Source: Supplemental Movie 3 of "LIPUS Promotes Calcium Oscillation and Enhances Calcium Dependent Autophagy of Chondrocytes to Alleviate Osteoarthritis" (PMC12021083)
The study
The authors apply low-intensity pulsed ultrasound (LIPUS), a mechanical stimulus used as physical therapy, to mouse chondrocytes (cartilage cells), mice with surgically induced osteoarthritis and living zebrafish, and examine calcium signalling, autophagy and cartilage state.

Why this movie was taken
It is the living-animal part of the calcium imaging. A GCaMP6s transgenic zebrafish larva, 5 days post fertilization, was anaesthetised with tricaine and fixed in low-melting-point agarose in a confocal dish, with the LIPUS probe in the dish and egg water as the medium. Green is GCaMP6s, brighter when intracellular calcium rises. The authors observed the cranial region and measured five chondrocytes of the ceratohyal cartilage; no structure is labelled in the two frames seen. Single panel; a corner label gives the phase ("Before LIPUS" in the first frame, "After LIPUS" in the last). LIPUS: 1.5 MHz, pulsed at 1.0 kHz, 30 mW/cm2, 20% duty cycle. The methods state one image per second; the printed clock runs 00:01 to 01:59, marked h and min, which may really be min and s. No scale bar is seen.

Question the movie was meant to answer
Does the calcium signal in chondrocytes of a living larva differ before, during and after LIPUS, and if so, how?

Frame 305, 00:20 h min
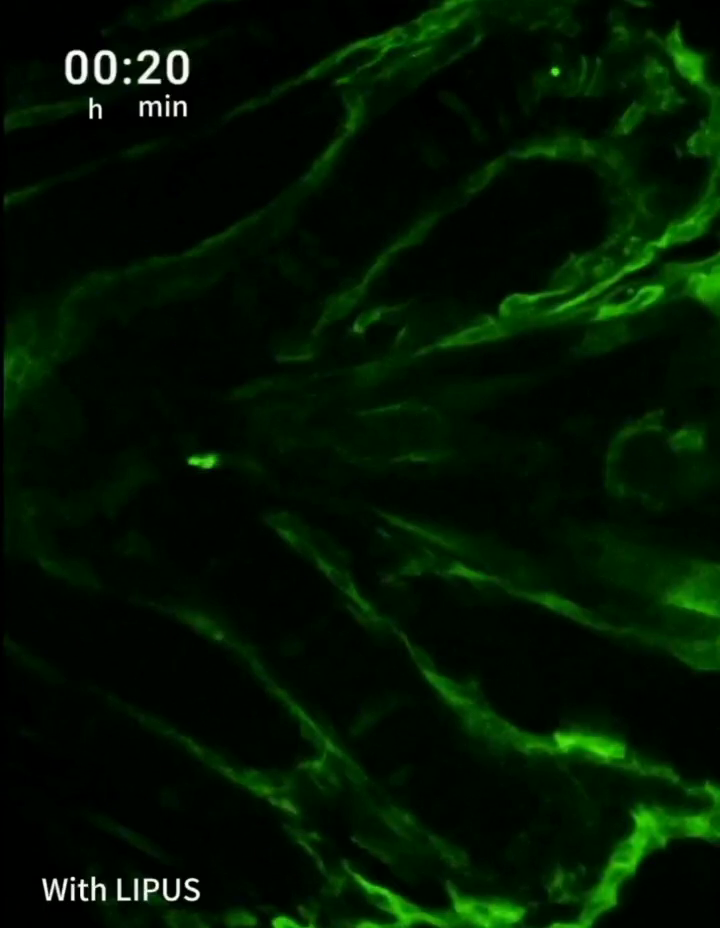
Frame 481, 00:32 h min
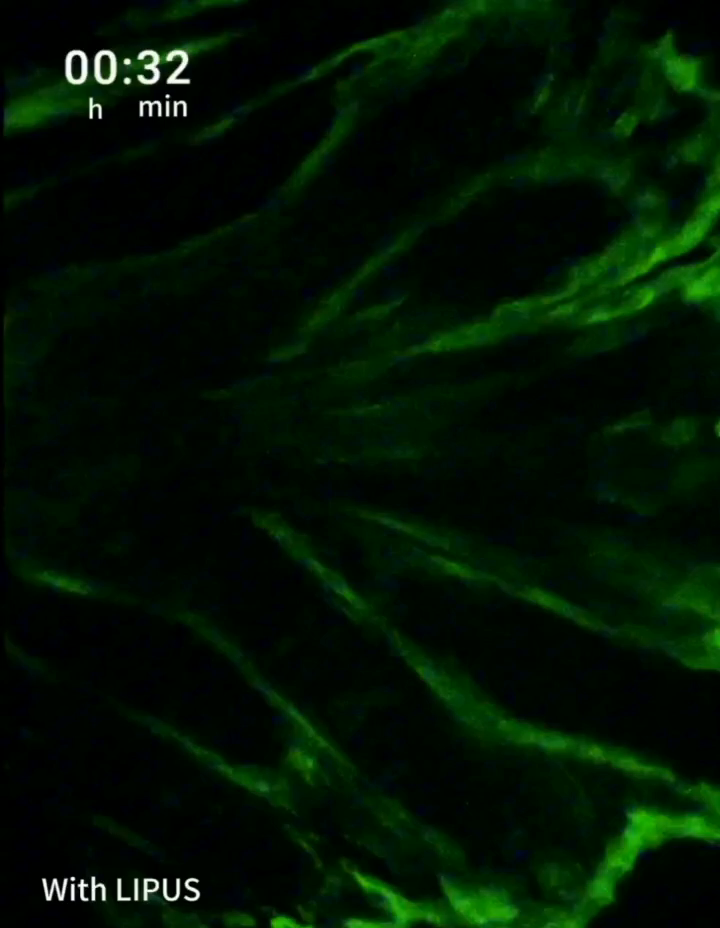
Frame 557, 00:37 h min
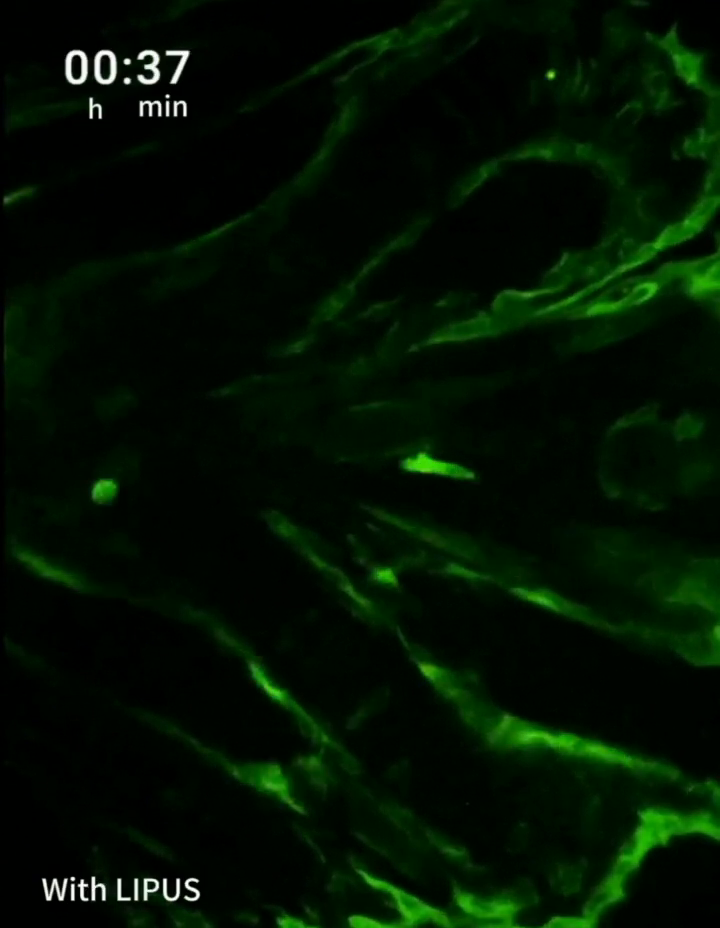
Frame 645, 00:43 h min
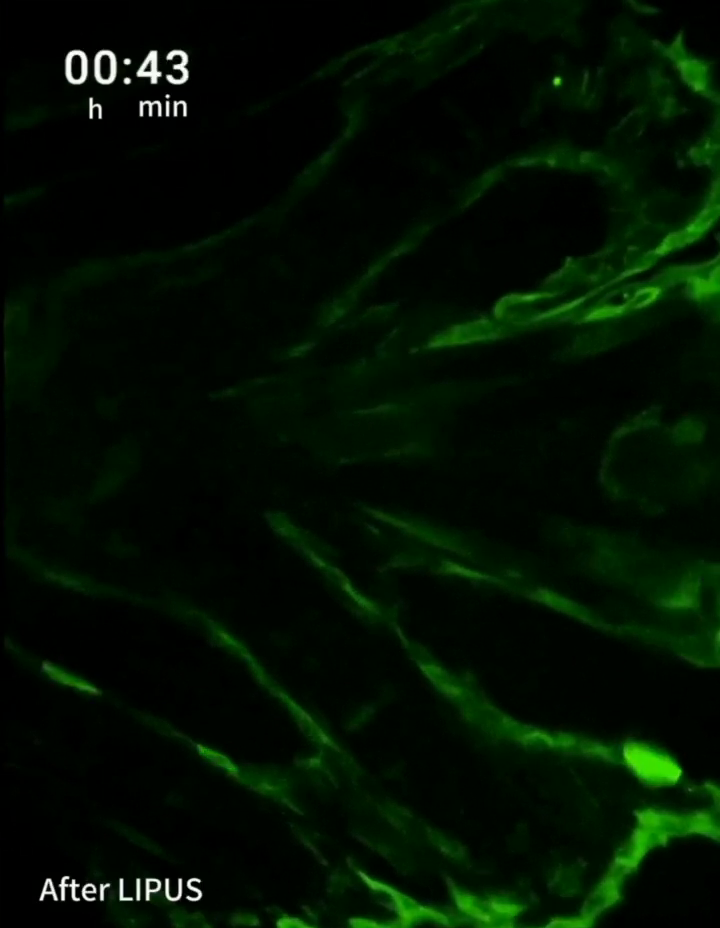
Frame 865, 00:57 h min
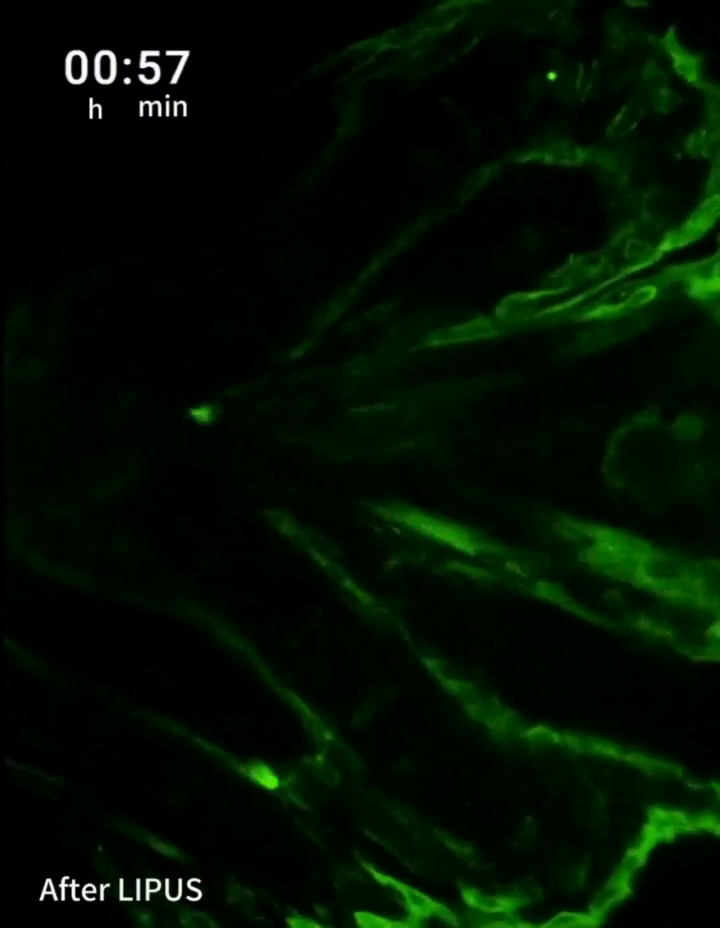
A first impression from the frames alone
The rise and fall of pulse rate tracks a slow change in which tissue is in view, as well as LIPUS. Seen: the front arch and outer borders glow in frame 1, grow dim through the high-activity period (about 00:41 to 01:15), and are visible again around 01:22 to 01:29, after a jolt just before 01:18. By my earlier counts, detectable pulses climbed before LIPUS (13 then 29 per ten clock units), rose to 47 and 84 during it, stayed near 55-60 until 01:00, and fell to about 16 after 01:20. Activity therefore peaks while the resting glow falls and drops as that glow returns. Inference: a slow focus shift could expose a more active sheath or skin layer or make pulses easier to detect. Alternatively, resting calcium may really fall while pulses become more frequent. Either matters, because the apparent LIPUS response starts early and outlasts the stimulus.

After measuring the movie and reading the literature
Half the view dims, but flashes don't follow
In the one living-fish ultrasound movie, one side of the head fades to black and returns, probably for optical reasons, but small regions that stay clearly in view still flash more and then less, so the fading does not explain the flashing, whose cause cannot be settled without an untreated fish.

No untreated larva, second colour or z-stack exists, so the causes of what follows are untested, and everything rests on one fish.

The first reader saw two things: resting glow fades and returns, and brief flashes become common and then rare. Both are there. The suggested link is not supported in the tissue where it can be checked.

The fade is one-sided. The front and upper-left fall to less than a fifth of starting glow by about 60 minutes and largely recover by 87. Four of four brightness classes there, from faint haze to bright borders, fade together, while the least-dimmed zone stays within ten per cent. A true fall in resting calcium should not blacken all tissue on one side. The larva also slides about 30 pixels from minute 10 to 32, by different amounts in different regions. I infer tilt, loss of the imaging plane or shading, and cannot say which.

If the fade made the flashes, steady tissue should not show their rise and fall. It does. Small tiles with steady brightness, sharpness and outline hold 57 events at 26 sites: 7 in 20 clean minutes before ultrasound, 28 in 31 minutes at 40-80, then 9 in 30 (p=0.025 and 0.003). At the strictest threshold the rise weakens to p=0.052. These tiles are a tenth of the area, and I claim no more than that. In the dimmed zone the answer depends on the detector: a fixed threshold loses events, a relative one gains them, so easier detection there is not excluded.

The reader's wider concern partly survives. Across all tissue, events rise from 6 to 25 per ten minutes before ultrasound begins, and do not change significantly across its onset (25 to 34, p=0.30). In steady tiles the early rise, 1 to 6, is too small to count on (p=0.125). The highest rate comes at 30-40 minutes, during ultrasound, and activity outlasts it by about 40 minutes. A delayed ultrasound effect remains possible, as do fading anaesthetic, strain and laser exposure.

The fade reaches the published result. ROI4 and ROI5, two of five traces in Figure 2G, sag and recover; circles at my estimate of their positions do the same. The passages I read do not comment. Late jolts also make the five regions co-vary.

Two short cultured-cell movies show no such linked arc. Motion artefacts in single-colour calcium imaging are known, as is spontaneous chondrocyte flashing. What is left is a caution about this one recording.

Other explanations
A. The fade or a focus change makes flashes more frequent or easier to detect (first reader), about 15% as main cause. For: whole-field rank correlation of rate with dimmed-side glow -0.58, and the dimmed zone does gain events under a relative threshold (17 in 20 min v 105 in 31), as easier detection on a falling baseline would give. Against: steady tiles and least-dimmed zone show the arc too, and two slow trends in one recording can correlate by chance.

B. Resting calcium truly falls while flashes increase, about 5%. Against: faint haze fades with the bright structures, on one side only.

C. LIPUS alone drives the arc, about 20%. For: maximum at 30-40 min, during LIPUS; a delayed, lasting effect is what the authors propose. Against: 6 to 25 events before LIPUS and no significant change across onset (25 v 34). The pre-LIPUS rise is not significant in steady tiles, so this is not excluded there.

D. Motion creates most flashes, about 10%. Against: downward-deflection control 0-3 per bin with jolts removed. For: at my estimated positions the five chondrocyte regions co-vary late (r 0.33-0.95 at 80-120 min), so late peaks are probably inflated; gentler movement could remain.

E. Bleaching causes the dimming, under 3%: it recovers and is one-sided.

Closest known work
PMC12021083 (opened; source): same movie; reports persistence after LIPUS and plots the ROI4/5 sag. Not discussed in the passages read: the fade, the drift, the rise before LIPUS.
PMC9518861 (opened, abstract-level passages; nearest for the artefact): motion causes intensity artefacts in GCaMP recordings, removable with an activity-independent second colour. Same general problem; neurons, no slow one-sided fade, no ultrasound. What is left as new is only that this artefact affects this dataset.
PMC5719003 (opened; nearest for the biology): spontaneous calcium oscillations in chondrocytes inside human cartilage samples, so flashing without a stimulus is known. Different species, excised tissue, no ultrasound.
Search openings only: PMC13721939 (LIPUS, calcium oscillations, joint lymphatics), PMC7290496 (LIPUS-evoked oscillations in a beta-cell line), PMC13206805 (macrophage calcium in zebrafish).

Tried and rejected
First registration locked at zero shift in some patches, so checks used imperfect alignment; checks use plain cross-correlation (self-test recovered 3, -7 px). Counts without jolt removal gave a false late burst (76 events at 100-110 min). My earlier reading that flashes nearly stop in the dimmed zone is withdrawn: a relative threshold shows otherwise. The migrating bright cell had been counted (26 of 363 events) and is now excluded. A stricter steady zone (ratio >0.9) had only 20 events; its arc has the same direction (1 in 20 v 11 in 31 min, p=0.043). Mock circles gave mixed peak counts and some overlap active borders, so I do not claim the paper's peaks are motion. Scripts in checks failed or returned nothing.

